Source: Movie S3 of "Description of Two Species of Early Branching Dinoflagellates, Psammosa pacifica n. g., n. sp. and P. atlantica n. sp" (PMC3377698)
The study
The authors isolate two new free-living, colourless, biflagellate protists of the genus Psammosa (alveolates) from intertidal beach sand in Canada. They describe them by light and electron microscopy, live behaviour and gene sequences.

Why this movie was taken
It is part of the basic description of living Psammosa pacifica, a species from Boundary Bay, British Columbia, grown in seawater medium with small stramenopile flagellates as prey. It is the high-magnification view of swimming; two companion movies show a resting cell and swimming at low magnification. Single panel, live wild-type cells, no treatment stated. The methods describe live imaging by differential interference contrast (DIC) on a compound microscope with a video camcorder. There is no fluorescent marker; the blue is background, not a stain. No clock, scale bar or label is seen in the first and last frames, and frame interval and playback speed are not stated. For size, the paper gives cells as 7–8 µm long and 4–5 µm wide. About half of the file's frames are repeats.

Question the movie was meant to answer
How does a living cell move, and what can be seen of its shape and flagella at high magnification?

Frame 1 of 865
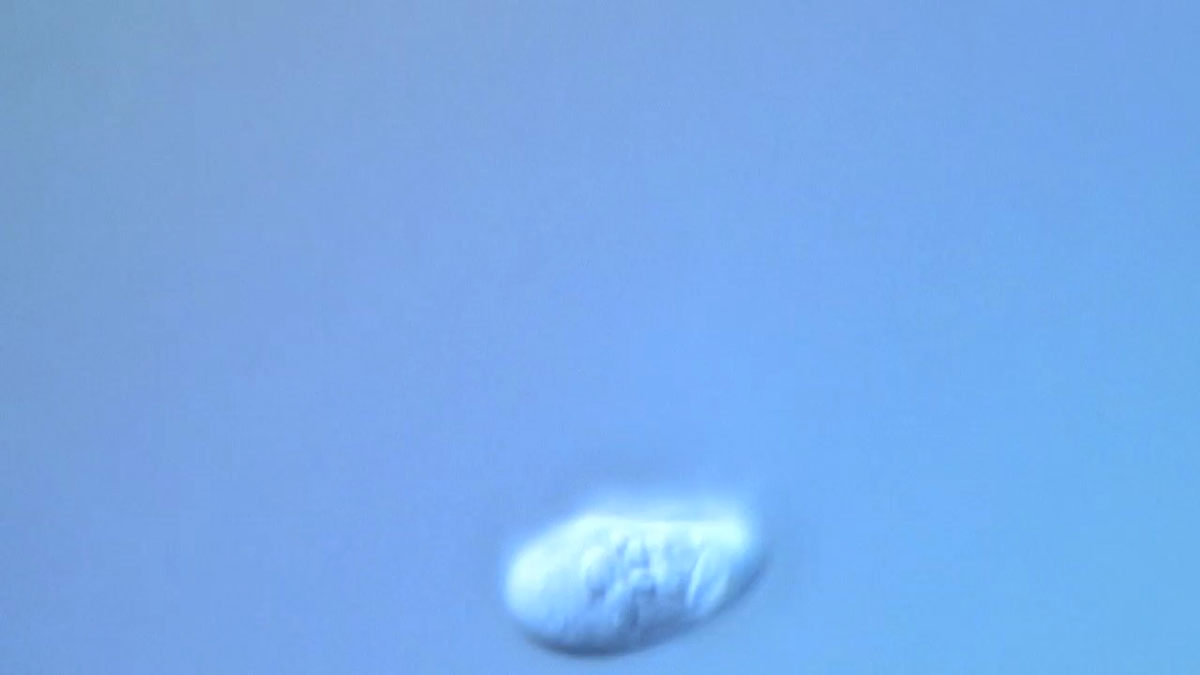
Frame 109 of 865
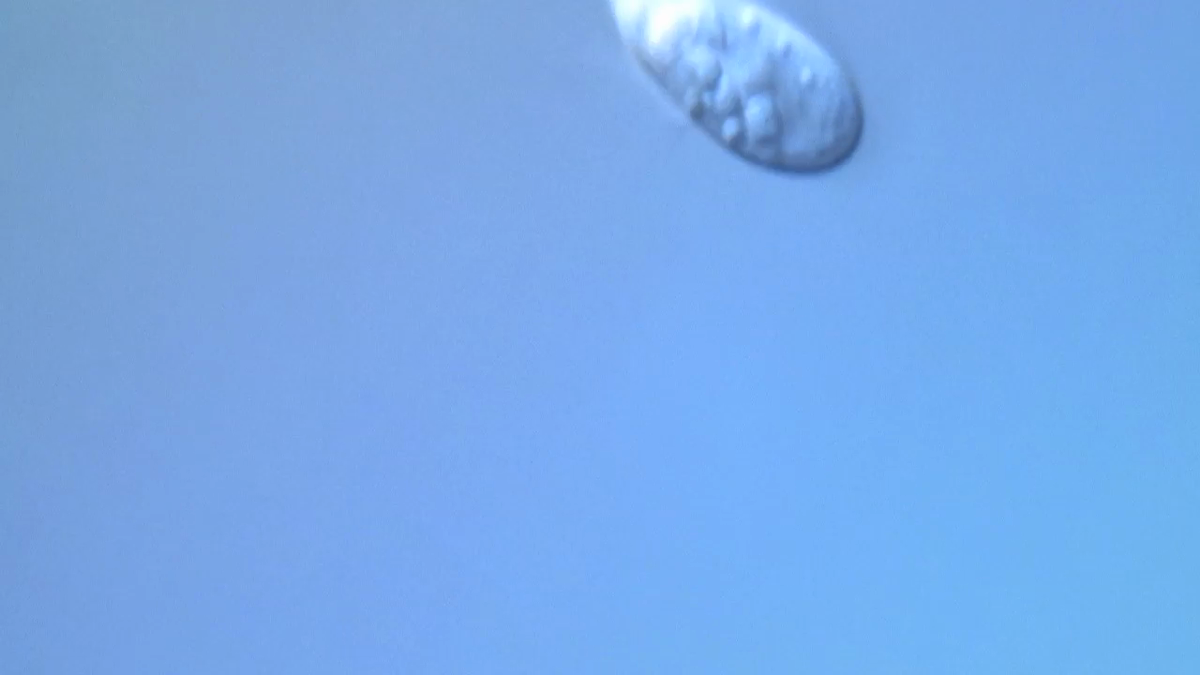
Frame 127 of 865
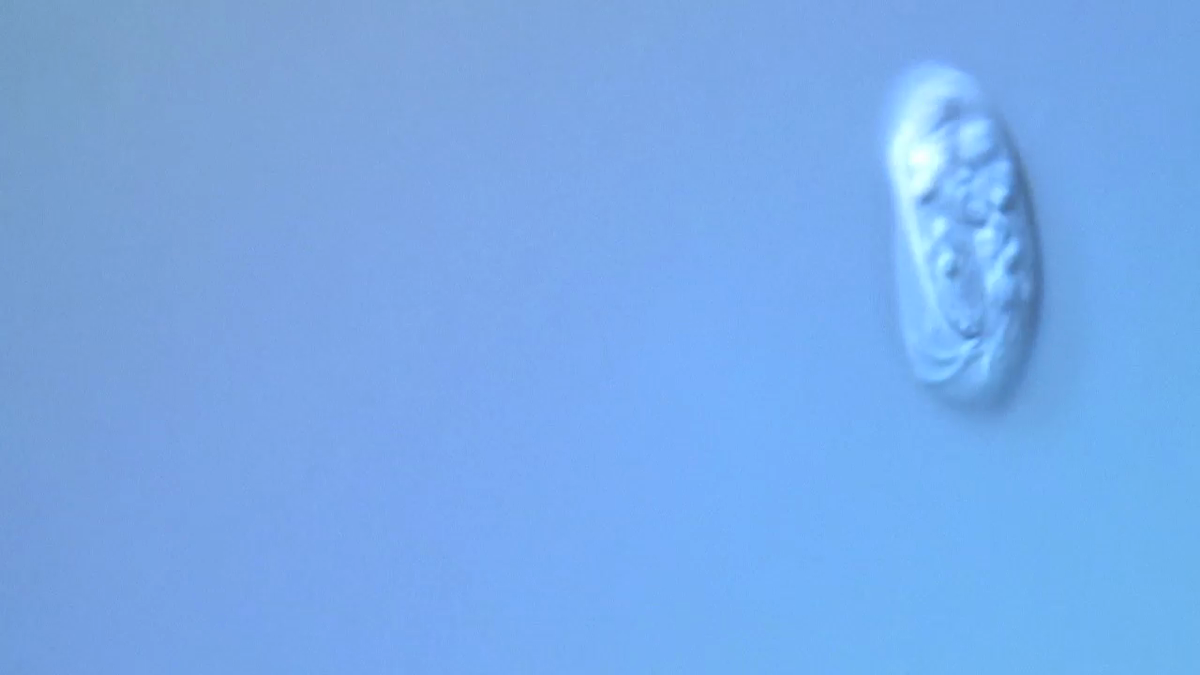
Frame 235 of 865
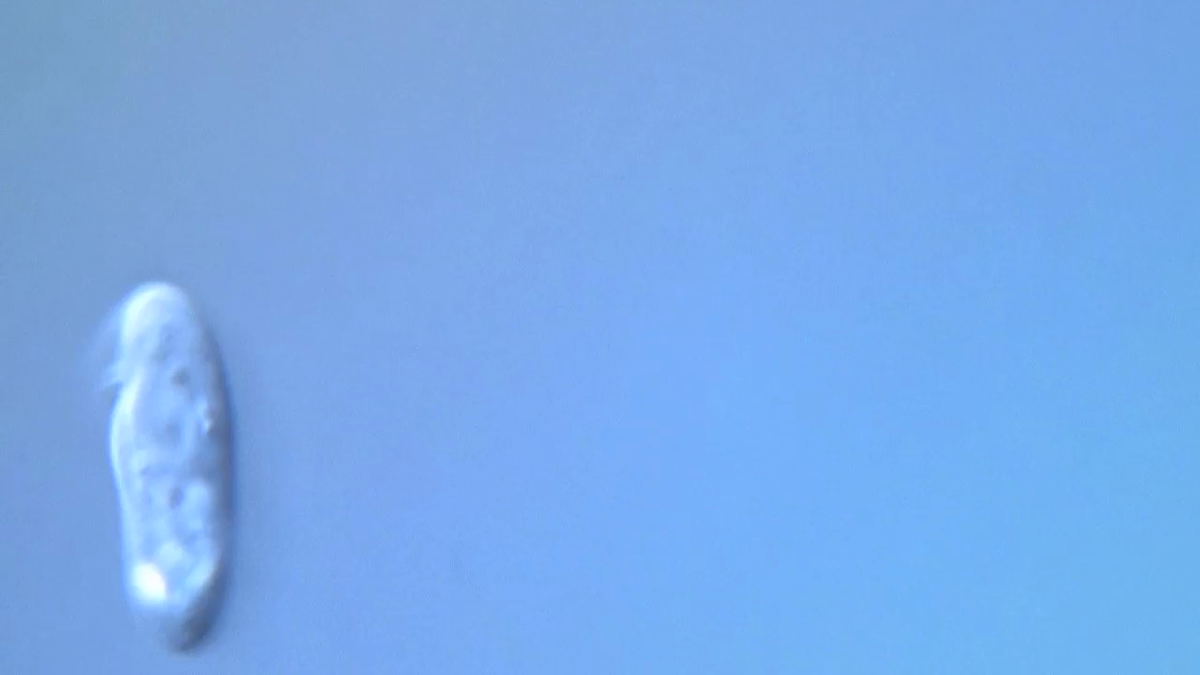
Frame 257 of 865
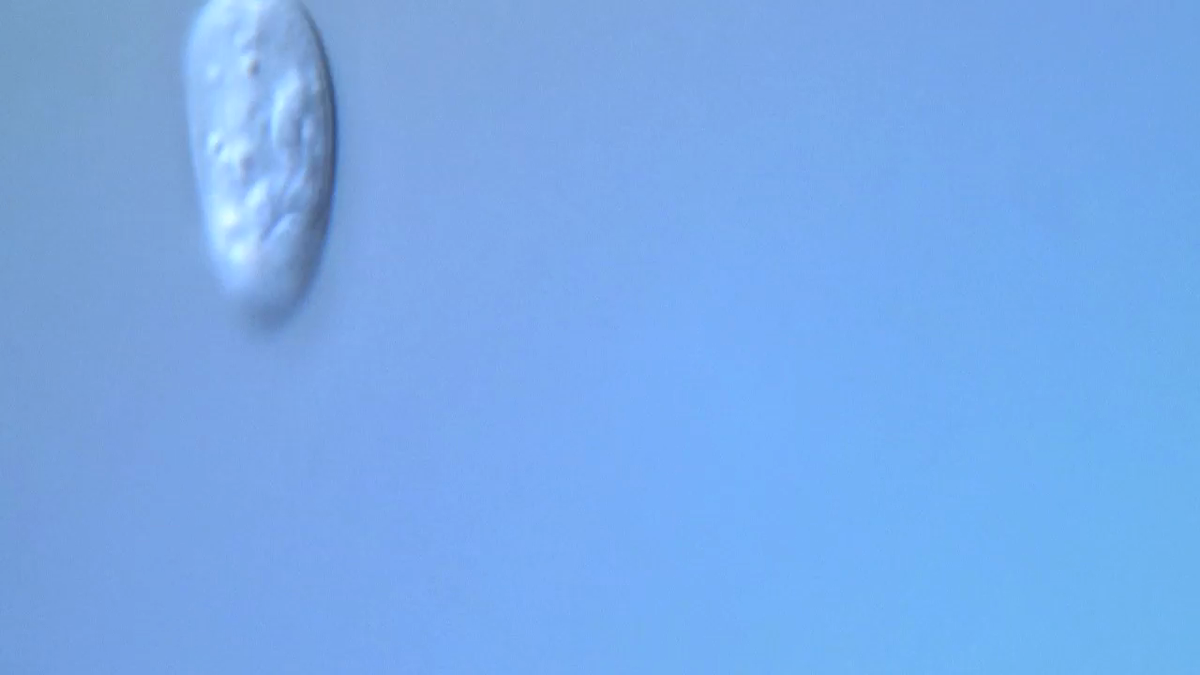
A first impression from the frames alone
Apparent cell length depends on image heading: the recording may be compressed along one axis. Rough measurements on the contact sheets give a length of about 150-155 panel pixels when the cell is nearly vertical (235, 247, 517), about 140-148 when tilted roughly 20 degrees (357, 361, 420, 589), and only about 108 when nearly horizontal (1). The upright slender profile has a length-to-width ratio near 2.8-2.9, but the paper's size range allows about 1.4-2.0. A horizontal compression to roughly 0.7-0.75 would explain both the heading dependence and much of the excess slenderness, and a rounded rear inclusion at 753 also looks taller than wide. Foreshortening of a tilted cell could explain frame 1, and one fully visible horizontal cell is weak evidence. If real, the distortion affects all turning angles, speeds and loop widths in my notes: a turn through horizontal would look faster and one through vertical slower. It would not by itself explain why turning is always clockwise, since swings are also seen near vertical.

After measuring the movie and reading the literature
The swimming movie looks squeezed sideways by a quarter
In this published movie a swimming cell looks about a quarter shorter when it lies sideways than when it stands upright, most likely because the video was squeezed horizontally, so its slender look and any turning angles or speeds read from it are probably distorted.

The decisive check, a calibration slide filmed in two directions, cannot be run. What follows is inferred from cell shape in one movie.

Psammosa pacifica is a barley-shaped flagellate, and one cell should keep its length as it turns within the picture. In Movie S3 it does not. Over 116 whole-cell frames in 9 passes, median length rises from 285 px lying sideways to 382 px upright. A horizontal squeeze to 0.76 fits; resampling whole passes gives 0.72-0.80, and no single pass drives it. All 4 passes with a wide span of headings give values below 0.8. Two narrow-span passes, one blurred, do not fit. Near-horizontal frames come from only 2 passes, and the sharp ones from one (399-415), a better case than the first reader's frame 1.

The biological rival is a tilted swimming loop seen foreshortened. Tilt or blur is visible in half of the horizontal frames. The other 6 of 12 have both ends about equally sharp and are just as short; frames with both ends sharp, at all headings, still give 0.76. The horizontal cell is also 1.19 times wider, and its area falls only to 0.91, where tilt predicts about 0.76 and no widening.

Real shortening with widening fits those size ratios slightly better than a pure squeeze does. It would, however, have to follow the picture axes. Upright and diagonal cells, which need not be shortened, already show texture about 1.3 times more compressed sideways than in Movie S1, though S1 shows a different, resting cell.

Movie S1 is the key control. Its cell turns from steep to horizontal and keeps its length (0.97, 370 frames). Squeezing S1 to 0.75 makes the same measurement return 0.73, so the test can find the effect. Movie S2 could not be tested. S3 frames carry no stated pixel shape, while S1 and S2 are marked square.

The cause is untested. The paper used a Canon XL H1s camcorder; from general knowledge, its HDV pixels must be widened by 4/3, and omitting that could give 0.75. The source block grid did not settle it. Widening by 4/3 equalises lengths in the frames shown and brings upright length-to-width from about 2.4 to about 1.8, inside the paper's 1.4-2.0.

Searched text and Figures 1, 2, 8 and 11 do not mention or show the distortion. This is most likely a video artefact, not biology. Its use is practical: check, and probably widen, Movie S3 before measuring shape, turning or speed. The taxonomy does not rest on it.

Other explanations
1. Foreshortening in a tilted loop. For: gives the same length-heading curve; some horizontal frames are tilted or part blurred (end-sharpness ratio below 0.8 in 6 of 12 horizontal frames). Against: the other 6 of 12 have both ends about equally sharp, in the same range as upright frames (medians 0.82 and 0.83), yet are just as short; area should fall to about 0.76 (0.91 seen) without widening (1.19 seen). About 6%; tilt probably adds to the shortness of pass 1-45 (k 0.66).
2. The cell really shortens and widens when sideways. For: constant volume predicts width about 1.15 and area about 0.88, closer to the measured ratios than a pure squeeze. Against: it would have to follow the picture axes; lateral texture compression is present in upright and diagonal cells, although compared with a different cell. About 5%.
3. Segmentation or DIC bias. Against: a similar measurement finds no change in S1 and recovers an imposed squeeze. Under 1%.
4. Pre-division shape, as the caption says: may add length, cannot tie length to heading.

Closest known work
PMC3377698 (opened): same movie; searched passages do not mention distortion. PMC8544843 (opened): nearest on method; tests lengths and speeds from standard video of human falls and finds 1D calibration raises horizontal velocity error 1.6-fold over a 2D grid. Same: an axis-dependent calibration problem. Differs: not microscopy, no pixel-aspect error. PMC3879320 (opened): same species, tomography, no match for video terms. PMC5029502 (not opened): flagellar apparatus review. Three searches found nothing on this distortion. What is left as new is only a correction note for this one movie; non-square-pixel distortion is well known (established knowledge).

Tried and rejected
First segmentation returned no output; rerun at half resolution. Noise spectra differ in x and y but interlacing or resampling could cause it. Source block grid ambiguous; only a 1280 x 720 file is suggested. Bright-inclusion roundness too scattered. Combined horizontal-vertical texture mean (1.15-1.23 against 0.93-0.95) does not separate squeeze from contraction; only upright and mid-heading values do. The first S1 fit included frames contaminated by flagellum and captions; refitted on clean frames: 0.97. S2 gave too few blobs.

